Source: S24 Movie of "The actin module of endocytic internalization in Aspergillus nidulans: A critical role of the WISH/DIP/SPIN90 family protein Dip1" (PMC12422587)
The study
The authors film fluorescent F-actin reporters in living hyphae (tubular cells that grow at their tips) and delete or inactivate genes for actin-regulating proteins, to test what each does in endocytosis and growth.

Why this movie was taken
It is part of the analysis of a double deletion mutant, capAΔ abpAΔ. capA encodes the alpha subunit of capping protein, which restricts addition of actin subunits to filament barbed ends; abpA encodes the homologue of budding yeast Abp1, a protein of endocytic actin patches. The cells express Lifeact-GFP, which binds F-actin; in this fungus it can label cortical endocytic patches, cables, contractile rings at septation sites and an apical spot. Single panel, displayed in inverted grey, so darker means more Lifeact-GFP signal. Filmed at 10 frames per second; the printed clock (seconds.milliseconds) runs from 00.000 to 29.600. No scale bar is visible in the frames supplied.

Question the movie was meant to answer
How are F-actin structures distributed in hyphae lacking both proteins, and how do they behave over about 30 s?

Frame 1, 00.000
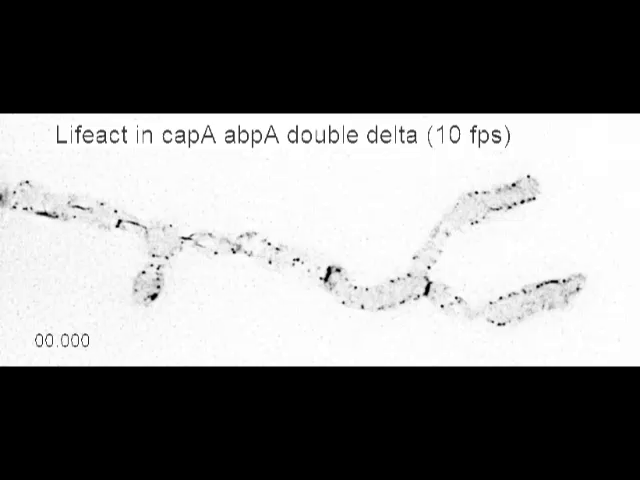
These hyphae grow by delivering secretory vesicles to the tip, and endocytosis just behind the tip normally retrieves excess membrane and recycles tip proteins. In wild-type hyphae, most actin patches form a subapical collar. At each patch, the Arp2/3 complex builds branched F-actin that helps pull the membrane inward against turgor. Capping protein stops barbed-end growth, keeping filaments short and saving actin monomers. In budding yeast, Abp1 promotes patch disassembly through kinases and, with a partner, also limits barbed-end elongation. Removing both therefore tests whether patches can still form, stay at the tip and turn over.

Here the double mutant still assembles cortical F-actin, but it is not confined to collars: Lifeact-GFP puncta line the plasma membrane from both branch ends back through the older hypha and into the stubby side branch. Near the ends, some puncta crowd into almost continuous rows, either clustered patches or elongated F-actin. Streaks in the older hypha are probably cables or aberrant bundles. Strong bands at the fork and farther back could be contractile rings at septation sites. The branches have uneven width, suggesting disturbed polarity. Neither end shows a clear apical spot in this focal plane. One frame cannot reveal patch lifetime, or whether every punctum is endocytic.

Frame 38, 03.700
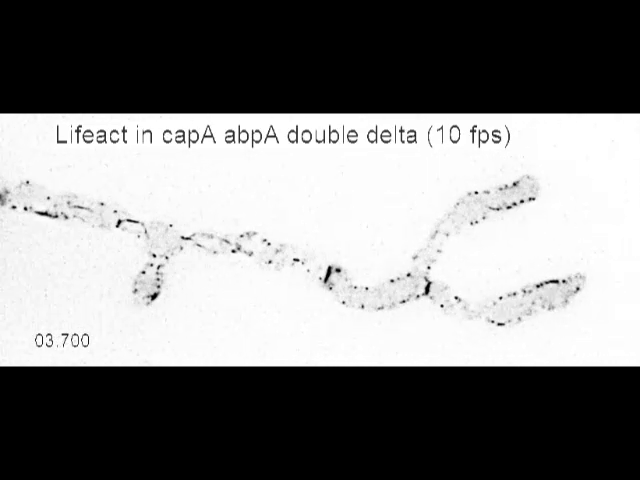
Over these 3.7 s most cortical F-actin stays put while some internal cables remodel. Along both branches and the side branch, most puncta hold their positions on the plasma membrane, as patches anchored to the cortex would. That doesn't yet show defective turnover: in budding yeast the actin phase of a normal patch lasts roughly 10-20 s, so puncta must be followed for longer. The dense clump near the end of the side branch also persists and may be aggregated patches.

In the older hypha, a short internal streak becomes thinner and paler, through filament loss, sliding or tilting out of focus. Nearby, a cable remains joined to a short transverse band and curves toward the side branch; this association is consistent with a septation site organizing cables, though the band may be an aberrant bundle. The large bands also persist, with no clear constriction, and neither hyphal end visibly extends.

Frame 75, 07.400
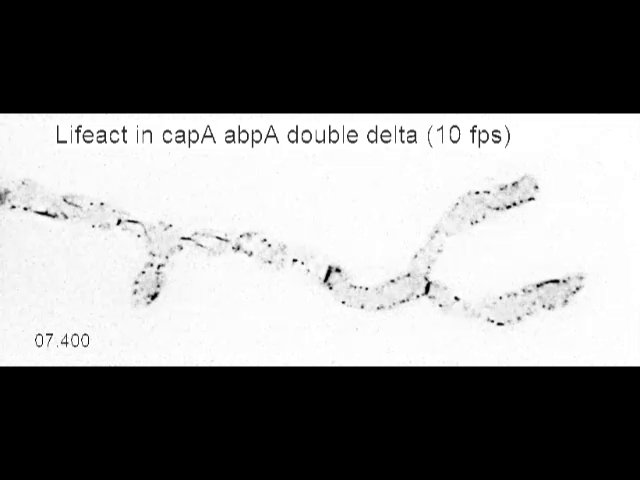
The mutant's F-actin continues to behave as two populations: internal structures in the older hypha change within seconds, while most cortical puncta keep their places. The internal streak that had been thinning fades further, and by 07.400 an oblique filament lies slightly behind its former position. The same cable may have swung or slid, or another may have come into focus. Beyond the side branch, looped filaments now appear as straighter, stronger segments, perhaps through bundling or myosin-driven pulling. The short transverse band loses roughly a fifth of its Lifeact signal and shortens, yet the cable stays joined to it, so the band is losing F-actin faster than the cable is.

About 70% of the puncta present at the start, the side-branch clump and the dense row near the lower branch end have now lasted 7.4 s, still within a normal patch lifetime. Patch turnover also survives without both proteins: a new punctum has built up on the cortex between the transverse band and the side branch, and one punctum at the side branch's neck pales. Neither end visibly extends, but a few seconds is too short to call growth arrested.

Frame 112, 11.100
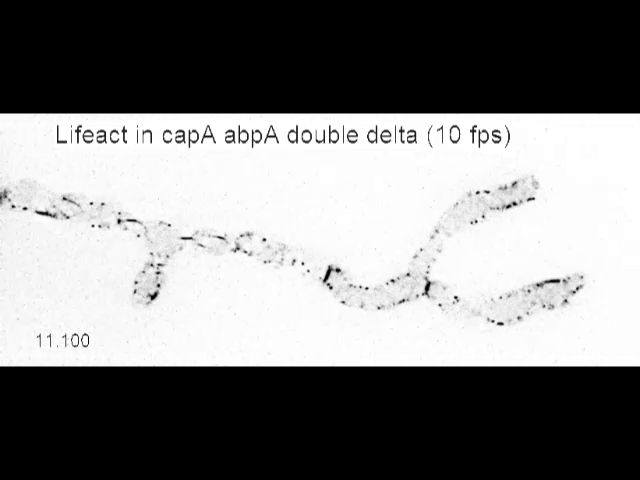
The mutant's transverse band keeps losing F-actin while many cortical puncta hold their places. The band, a solid bar at first, is now about 40% weaker and reduced to a short block, and from about 09.900 a punctum stands beside it on the same line across the hypha. A bundle breaking into separate foci, or a septation ring reorganizing, would look like this. Its cable keeps the attachment and a strong anchored segment, but the far, curved part fades, suggesting disassembly or tilting away from the focal plane. Beyond the side branch, the strengthened segments last and even gain a little signal, so the bundling or alignment there has held for several seconds.

Cortical turnover continues. Two puncta at the base of the side branch's neck weaken, while another farther along the neck becomes more distinct. The branch-end clump keeps its F-actin. About 60-70% of the original puncta and the dense row in the lower branch have lasted 11.1 s, still not clearly abnormal by the yeast comparison. The large bands show no clear constriction.

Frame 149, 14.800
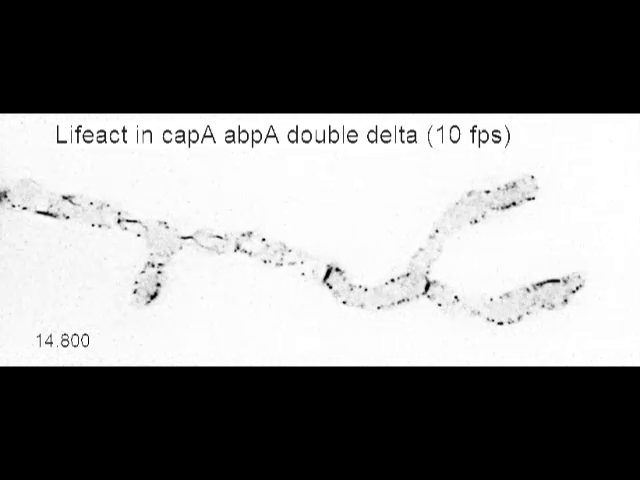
The double mutant's cables weaken locally while its cortex mixes persistent patches with others that disassemble. Just over half of the original puncta have now lasted 14.8 s, well into the 10-20 s range of a normal yeast patch, so widespread persistence much beyond this would begin to suggest slow disassembly. But two puncta at the base of the side branch's neck have now largely faded, and a strong one on the upper branch's outer flank is lost after about 11 s. The side-branch clump keeps its F-actin and lengthens along the outer flank. It may be an aggregate whose filaments are replaced as fast as they are lost, or a set of neighbouring patches.

Just beyond the side branch, both sides of the open cable loop lose signal, consistent with unbundling or filament loss, though movement through focus could contribute. The cable joined to the transverse band keeps its attached segment while its far end grows fainter, suggesting that the anchored part is more stable. The dense row in the lower branch persists as a nearly continuous strip, which favours elongated or bundled F-actin over separate patches. The large bands do not visibly constrict, and neither hyphal end visibly extends.

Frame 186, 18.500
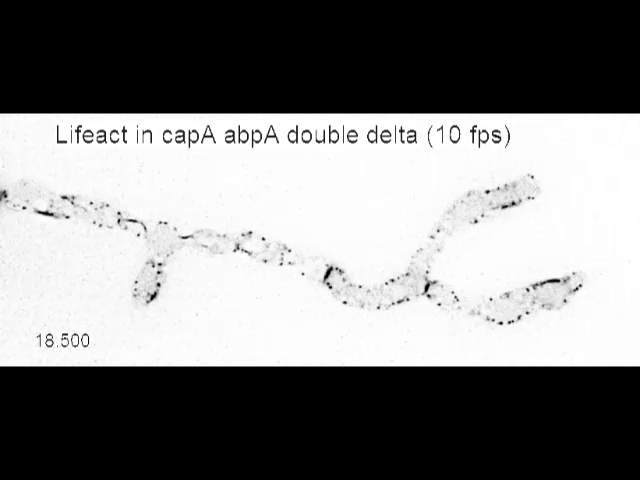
The cable anchored to the transverse band rebuilds or returns its curved end. That end, a faint arc at 14.800, darkens outward from the anchored segment between about 15.400 and 17.300, then holds its shape toward the side branch. The earlier fading was therefore not lasting loss of this part. Filaments may have been added or bundled along the surviving arc, perhaps by a formin at the band or by free barbed ends left without capping protein, but tilting back into focus would look similar. Beyond the side branch, the looped cables instead grow paler, so cable remodelling is local.

Roughly half of the original cortical puncta, including the main ones on the side branch's outer flank, have now lasted 18.5 s, near the upper end of the yeast range, making slow turnover more likely though unproven. Disassembly is also plain: one punctum on the side branch's opposite flank fades out, and another on the hypha behind the fork shifts and is lost by about 17.800. The terminal clump, the lower-branch strip and the large bands persist, and neither end visibly extends.

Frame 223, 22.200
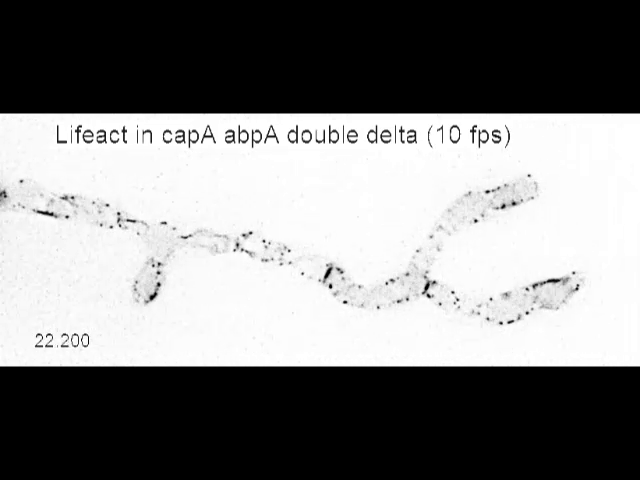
The anchored cable loses its curved end again while a large minority of the double mutant's patches remain in place. The cable's far arc is well marked at 18.500, then pales and thins by about 20.400 and stays faint, yet the segment joined to the transverse band persists. The recovery I described earlier was therefore brief. Repeated fading over a stable base fits a free end that repeatedly loses and regains filaments, or one that swings through the focal plane; the movie cannot separate these.

The main puncta on the side branch's outer flank, its terminal clump and the lower-branch strip have now lasted 22.2 s, but only about 35-45% of all original puncta have. In yeast, tagged Abp1 itself stays about 18-22 s (PMC4114835), so that comparison is borderline. In wild-type A. nidulans filmed for the same study, few patches hold one site beyond 10 s, which is stronger evidence for slow turnover here. Replacement at the same sites remains possible. Other patches still go through a full cycle: the one that formed between the transverse band and the side branch dims sharply after about 21 s, as does one on the side branch's inner flank. The large bands do not visibly constrict, and neither end visibly extends.

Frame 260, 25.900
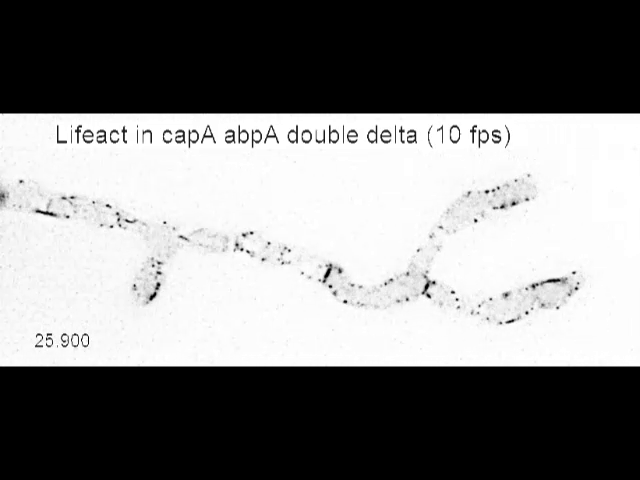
The double mutant's anchored cable bends and loses F-actin, including from its attached part. The segment joined to the transverse band, a straight rod at 22.200, curves from about 23 s into a short hook that persists, and by 25.900 it is shorter and paler, with only a thin, faint tail running toward the side branch. This qualifies my earlier view that the anchored base was stable. Filament loss, buckling under motor pulling or tilting out of focus could all explain it. The band itself now reads as a row of puncta across the hypha. Farther back, an oblique filament becomes clearer beside the thick streak, while the looped cables beyond the side branch fade further, so cables remain locally dynamic.

Patch turnover continues: the punctum between the transverse band and the side branch disappears, ending a visible life of about 20 s, while one on the side branch's inner flank becomes more distinct. The branch's terminal clump, the main outer-flank puncta and the lower-branch strip have now lasted 25.9 s, supporting slow disassembly at those sites, although renewal at fixed sites would look the same. The large bands show no clear constriction and neither end visibly extends.

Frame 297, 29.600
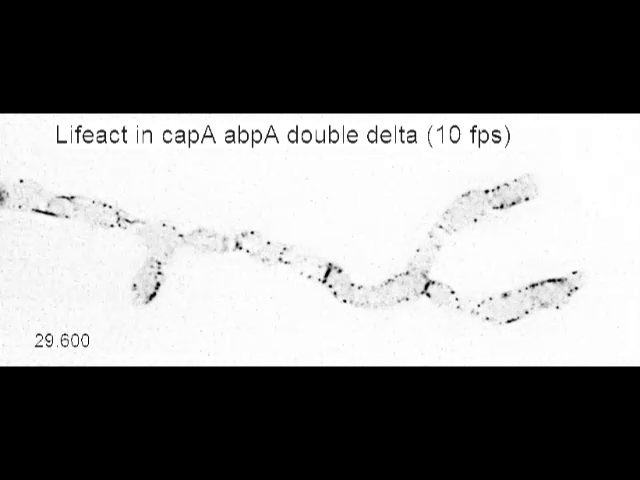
The double mutant's anchored cable keeps losing F-actin, while many of its remaining cortical patches stay fixed. From 25.900 the hooked segment becomes more kinked and paler, and the thin tail toward the side branch, still traceable at 29.600, loses more signal. The cable therefore does not recover as it did earlier. Disassembly or tilting away from the focal plane could explain this; general signal loss over a few seconds is too small. Farther back, cables beside the thick streak rearrange into a longer arc.

Patch turnover is still mixed: a punctum on the inner side of the side branch's neck weakens, and one on the lower branch's outer flank nearly vanishes. The side-branch clump and the main outer-flank puncta have lasted all 29.6 s, still favouring slow turnover at those sites without excluding renewal in place. The lower-branch strip now looks more beaded, which weakens my earlier preference for one elongated bundle over crowded patches.

Overall, F-actin assembles without both proteins, but its patches are spread along the hyphae, and about a quarter to a third of the original ones remain in place to the end. Neither visible tip extension nor band constriction occurs during the movie.

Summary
Fungal hyphae normally concentrate endocytic actin patches behind the growing tip, where branched F-actin bends the membrane inward. Capping protein keeps those filaments short; in budding yeast, Abp1 promotes patch disassembly. Without both proteins, these hyphae still assemble cortical puncta, cables and strong transverse bands. At 00.000 the puncta line both branches, the side branch and the older hypha.

Patches turn over, but slowly. About 60-70% of the original puncta are still at their sites after 10 s, 40-50% after 20 s and 25-35% at the end, while others fade, and one forms and disappears within about 20 s. Cables change within seconds: those beyond the side branch strengthen until about 11 s, then become faint by 29.600. The cable attached to a transverse band loses, regains and loses its curved end between 11.100 and 22.200, then bends and keeps fading to 29.600. That band loses about 40% of its signal by 11.100 and becomes a row of puncta. Filament turnover, motor pulling or focus could contribute. The large bands show no clear constriction, and neither hyphal end visibly extends.

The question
The movie answers partly. Distribution is clear: at 00.000 and 29.600, cortical F-actin extends far behind both branch ends. Wild-type hyphae filmed for the same study also have patches far back, but add a compact subapical collar and an apical spot; here the rows near the ends are dense but no compact collar or apical spot is obvious in this focal plane. Cables lie mainly in the older hypha, and bands mark the fork and a site behind it.

Behaviour supports slow turnover. By the same measure, no more than about 15% of patches in two wild-type hyphae hold one site for 10 s, against over 60% here. Renewal in place would look similar, and wild-type patches may also leave their site by moving. High Lifeact levels can themselves slow actin in this fungus (PMC4860496), so expression must match. Without the single mutants, the movie cannot assign these features to either protein or measure endocytosis.

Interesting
1. The anchored cable regains its curved end once, between about 15.400 and 17.300, then bends and fades while its band breaks into puncta. The band may organize the cable through a formin, with the free end unstable. Attachment is fairly certain, the mechanism is not. Tagging the formin SepA, using fast z-stacks and acutely inhibiting myosin would separate assembly, pulling and focus changes.

2. The fork band keeps its overall F-actin, but its dense core thins while a punctum forms beside each of its ends, clear by 22.200. The band farther back loses up to about a fifth of its signal by then. Rings could be handing F-actin to neighbouring patches, or tilting. Confidence is low. Rings in this fungus take many minutes to shrink (PMC4860496), so 30 s cannot exclude constriction. Myosin-II and septum markers filmed over several minutes would test this.

3. The lower-branch strip looks nearly continuous at 14.800 but more beaded at 29.600, as its basal part already was at 00.000. Crowded patches may merge optically, or a cortical bundle may break up. The change is moderately certain, its cause unclear. Super-resolution imaging with fimbrin and Arp2/3 markers, plus photobleaching recovery, could distinguish patches from bundles and reveal renewal at fixed sites.

